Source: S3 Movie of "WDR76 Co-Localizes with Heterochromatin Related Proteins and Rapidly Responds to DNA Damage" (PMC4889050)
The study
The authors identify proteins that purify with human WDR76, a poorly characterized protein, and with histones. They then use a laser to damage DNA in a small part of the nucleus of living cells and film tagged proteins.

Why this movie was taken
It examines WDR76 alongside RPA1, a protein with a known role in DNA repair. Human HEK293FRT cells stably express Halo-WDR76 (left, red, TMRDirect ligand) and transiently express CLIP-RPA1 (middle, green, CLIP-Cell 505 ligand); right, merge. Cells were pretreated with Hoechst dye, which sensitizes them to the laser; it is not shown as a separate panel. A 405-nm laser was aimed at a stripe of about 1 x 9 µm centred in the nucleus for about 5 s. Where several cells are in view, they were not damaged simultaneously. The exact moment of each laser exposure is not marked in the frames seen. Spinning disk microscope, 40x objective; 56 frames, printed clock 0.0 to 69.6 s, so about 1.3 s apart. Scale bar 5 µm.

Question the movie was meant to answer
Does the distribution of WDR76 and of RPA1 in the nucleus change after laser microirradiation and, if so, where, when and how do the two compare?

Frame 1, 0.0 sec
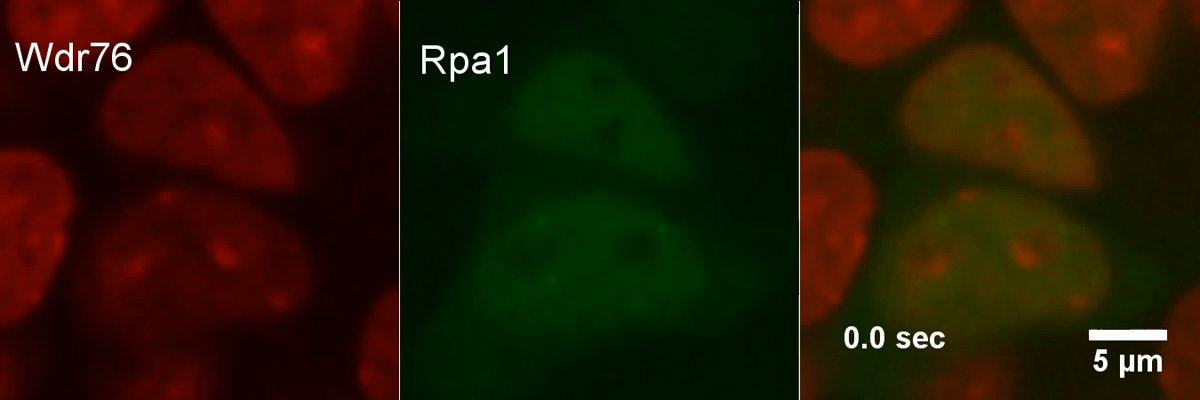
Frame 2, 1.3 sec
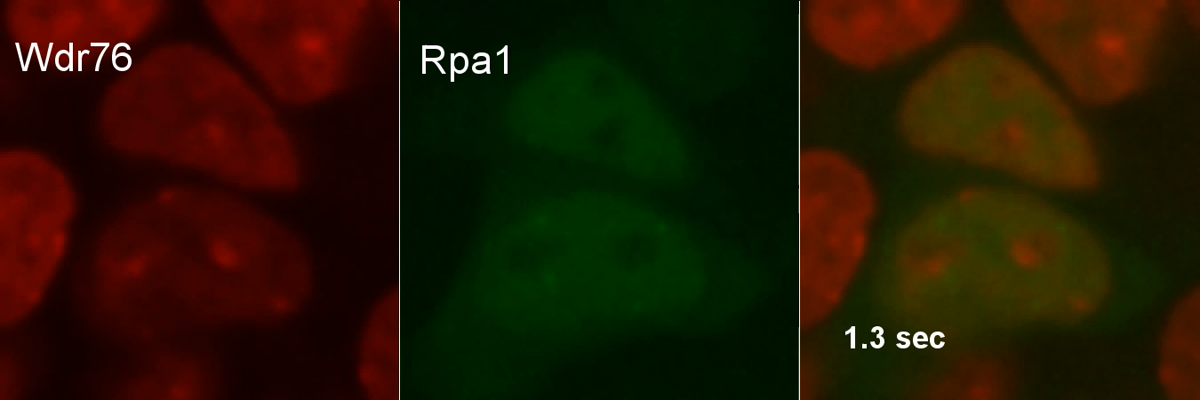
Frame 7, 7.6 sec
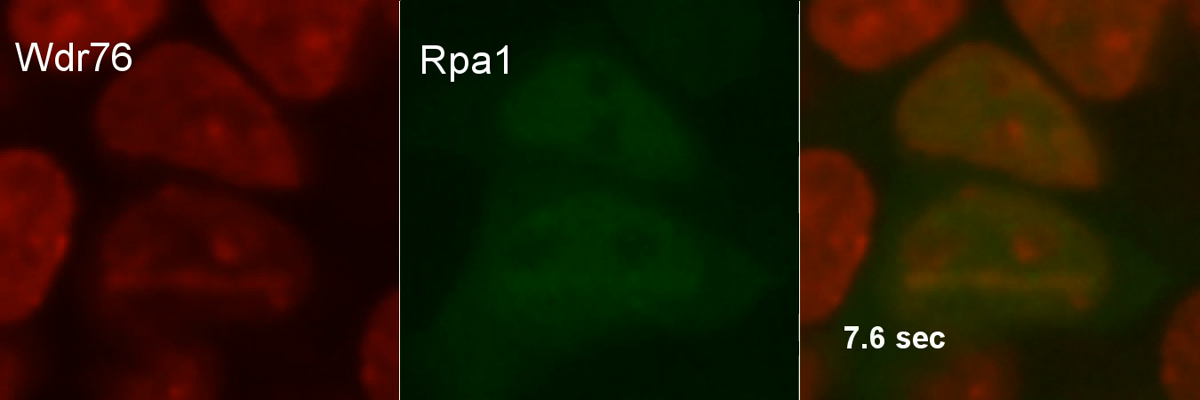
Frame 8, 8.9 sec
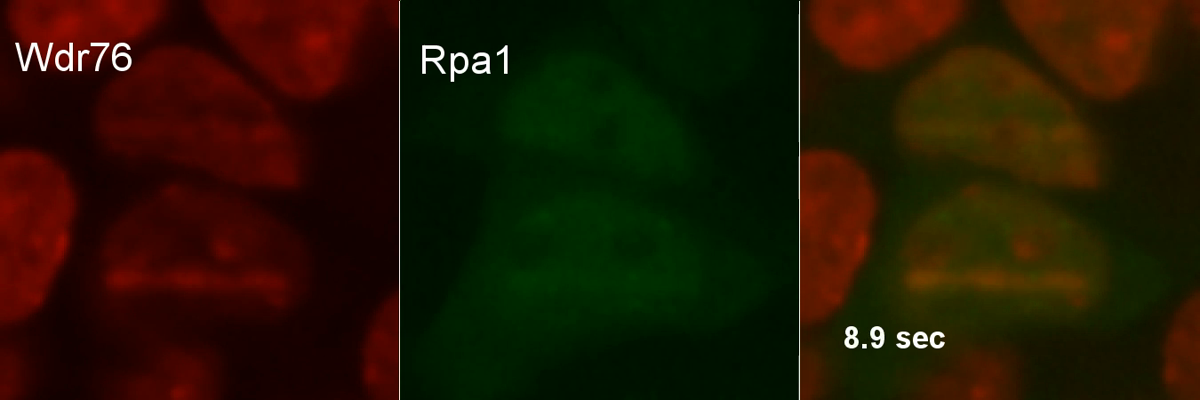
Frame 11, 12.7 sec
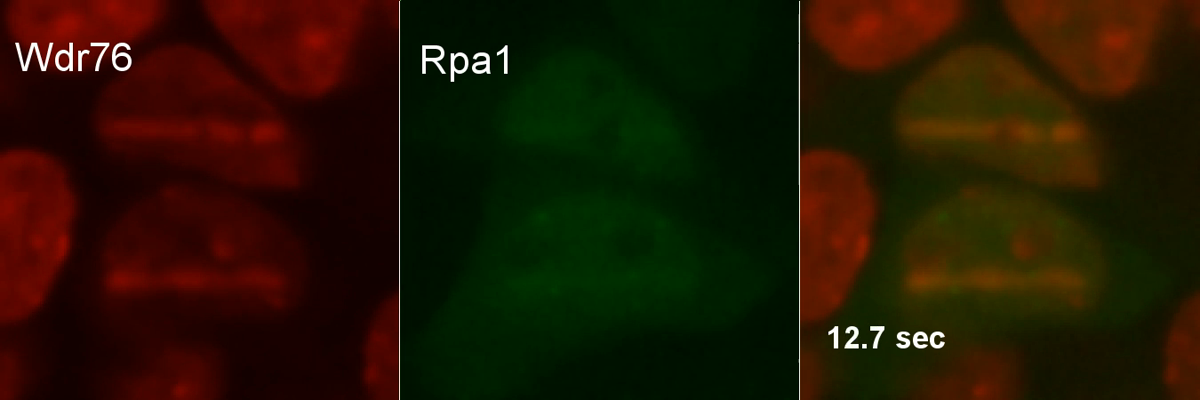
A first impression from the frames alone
Distant WDR76 patches dim together with the nucleoplasm at the hit, an accidental bleaching test suggesting that patch-bound WDR76 exchanges within seconds. Seen: in the lower nucleus WDR76 falls in the nucleoplasm and in patches outside the irradiated line in the same frame, before much WDR76 has gathered on the line; neighbours keep their signal. Earlier notes called this bleaching. Established: a line-focused laser should bleach molecules away from the line mainly if they diffuse through it during the roughly 5 s exposure, unless light scatters or spreads out of focus. Inference: the patches, probably heterochromatin, may hold WDR76 only briefly, so the same molecules that label them could supply the lesion. Alternatives are stray 405-nm light across the nucleus, or damage actively loosening WDR76 from the patches.

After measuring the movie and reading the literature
WDR76 patches fade gradually after the laser hit
In all 12 laser-hit nuclei measured, WDR76 fluorescence drops at once mainly within about 3 micrometres of the line, and in 9 of 10 nuclei with usable distant patches those patches then fade with their surroundings over the next 20 frames; whether this means that patch-bound WDR76 exchanges is likely but not settled.

No experiment here bleaches WDR76 without damaging DNA, so the cause of patch fading cannot be tested from these movies. The nearest runnable test, loss of patch signal above its surroundings compared with unhit nuclei, gave p=0.15 with all patches and p=0.013 with only the brighter ones. Exchange is therefore likely, not shown.

What is seen is clear in part. WDR76 dims at the hit in 12 of 12 targeted nuclei across six movies, and the loss falls away with distance: in S3, 0.78 at 1-1.5 um and 0.98 at 4-5 um. Neighbouring nuclei at 2-4 um mostly keep their signal (0.92-1.11). This argues against light spread evenly over the field, though not against beam spread within about 2 um. Bleaching on the line with slow spread of bleached molecules is the simplest account. 

The first reader proposed that patches exchange within seconds, because they dim with the nucleoplasm. Patches near the line do dim, but on average they keep their excess over the nucleoplasm (0.95-1.03), and patches beyond 3 um hardly change. Individual results differ: patches in S2 and S8, and the upper-edge patch in S3, lost excess at once. The S3 patch is matched by a similar change in an untargeted nucleus. 

Distant patches fade later. By 20 frames, patch signal is below 0.9 in 9 of 10 targeted nuclei and 2 of 11 controls, with nucleoplasm falling alike. One S1 nucleus held 1.01 over 20 frames before its hit and fell to 0.88 over 20 frames afterwards. This suits patch WDR76 mixing with a pool that the line drains and bleaching dilutes. Against it, excess was kept in three of ten nuclei and partly returned in three others, and some control patches drifted as much. Damage-promoted release, or stable patches under a fading nucleoplasm, remain open.

Timing carries a caution. A 5 s exposure cannot fit a 1.3 s frame interval, and existing stripes jump when another cell is hit, so printed times understate elapsed time.

The paper plots a dip on the line (Figs 3B, 5B, S3B, S4C) but I found no measurement of patches or distance. Bleaching by damage lasers is known. HP1 exchange at heterochromatin, with half-times near 10 s, is the nearest known result. What remains new is a modest lead about WDR76 itself, which FRAP without Hoechst would settle.

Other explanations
(a) Uniform stray 405-nm light: about 5%. Against: neighbours 2-4 um from the line read 0.92-1.11, 16 of 18 at or above 0.95, and 0.94-0.98 at 1-2 um in S4, while target nuclei read 0.80-0.94 at 2-3 um. For: two low neighbour values (0.92, 0.93) overlap the target range, and S3 lower is 0.92 at 5-6.5 um. Beam spread within ~2 um is not excluded.
(b) Patches fully exchanging during the exposure (first reader's version): about 15%. It predicts that excess falls with nucleoplasm. Where nucleoplasm was <0.9, excess was 0.97 (IQR 0.83-1.08, n=26), not different from 1 (p=0.26) and above nucleoplasm 0.84 (p=0.0008). For it: S2 patches 0.65, 0.79 and 0.78, S8 0.61, and S3 P3. Immobile patches would also be misjudged if directly bleached within ~2 um.
(c) Damage-promoted release from patches: about 25% for the late phase; untested, and predicts the same fading.
(d) Patch binding largely stable, with fading from overlying nucleoplasm, focus or motion: about 20%; supported by the nuclei that keep their excess and by drifting control patches.
(e) Imaging bleaching: about 5%; 9 of 11 control nuclei stay at or above 0.9 at +20 frames. The S1 lower-right control fell to 0.84 and 0.73; I could not tell why.

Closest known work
NEAREST: PMC2701926 (opened, passages): FRAP of HP1 at heterochromatin foci, half-times about 7-11 s in synchronized cells, while SUV420H2 stays bound. Same kind of behaviour; different proteins, mouse cells and a direct mobility test. Left as new: only a suggestion, from 10 nuclei, that WDR76 in similar patches also exchanges, more slowly than the exposure.
PMC4889050 (source, opened in part): plots the on-line dip, not patches.
PMC6284507 (opened, passages): tagged molecules near a UV line, and those recruited during ~1.5 s, are bleached, hiding early recruitment. Explains the dip; no WDR76.
PMC4389229 (opened, passages): GFP-WDR76 on chromatin and in foci after replication stress; no mobility passage returned.
PMC3068931 (opened, passages): HP1beta and others recover more slowly at foci; WDR76 not in its listed protein set.
Searches, openly licensed titles and abstracts only, gave no WDR76 mobility study.

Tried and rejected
Least-squares motion estimate diverged, replaced by phase correlation. Fixed regions misread moving patches, replaced by tracking. The a check 'upper' mask merged most of the field. Patches on printed labels removed before pooling. 
Corrected in this version: the a check control pools hid variation between nuclei. Regrouped by nucleus, the 'not yet hit' control is a single S1 nucleus, and two control nuclei do fade (S1 lower-right, S8 upper-right). The excess result is now reported as threshold-dependent, and exchange lowered from 65% to 50%.
Jumps at frames 31 and 61 look like video keyframes; those at hits fit hidden time. The a check whole-region sum for the left S3 neighbour rises to 1.13 by the end, a motion or focus effect in a fixed mask.

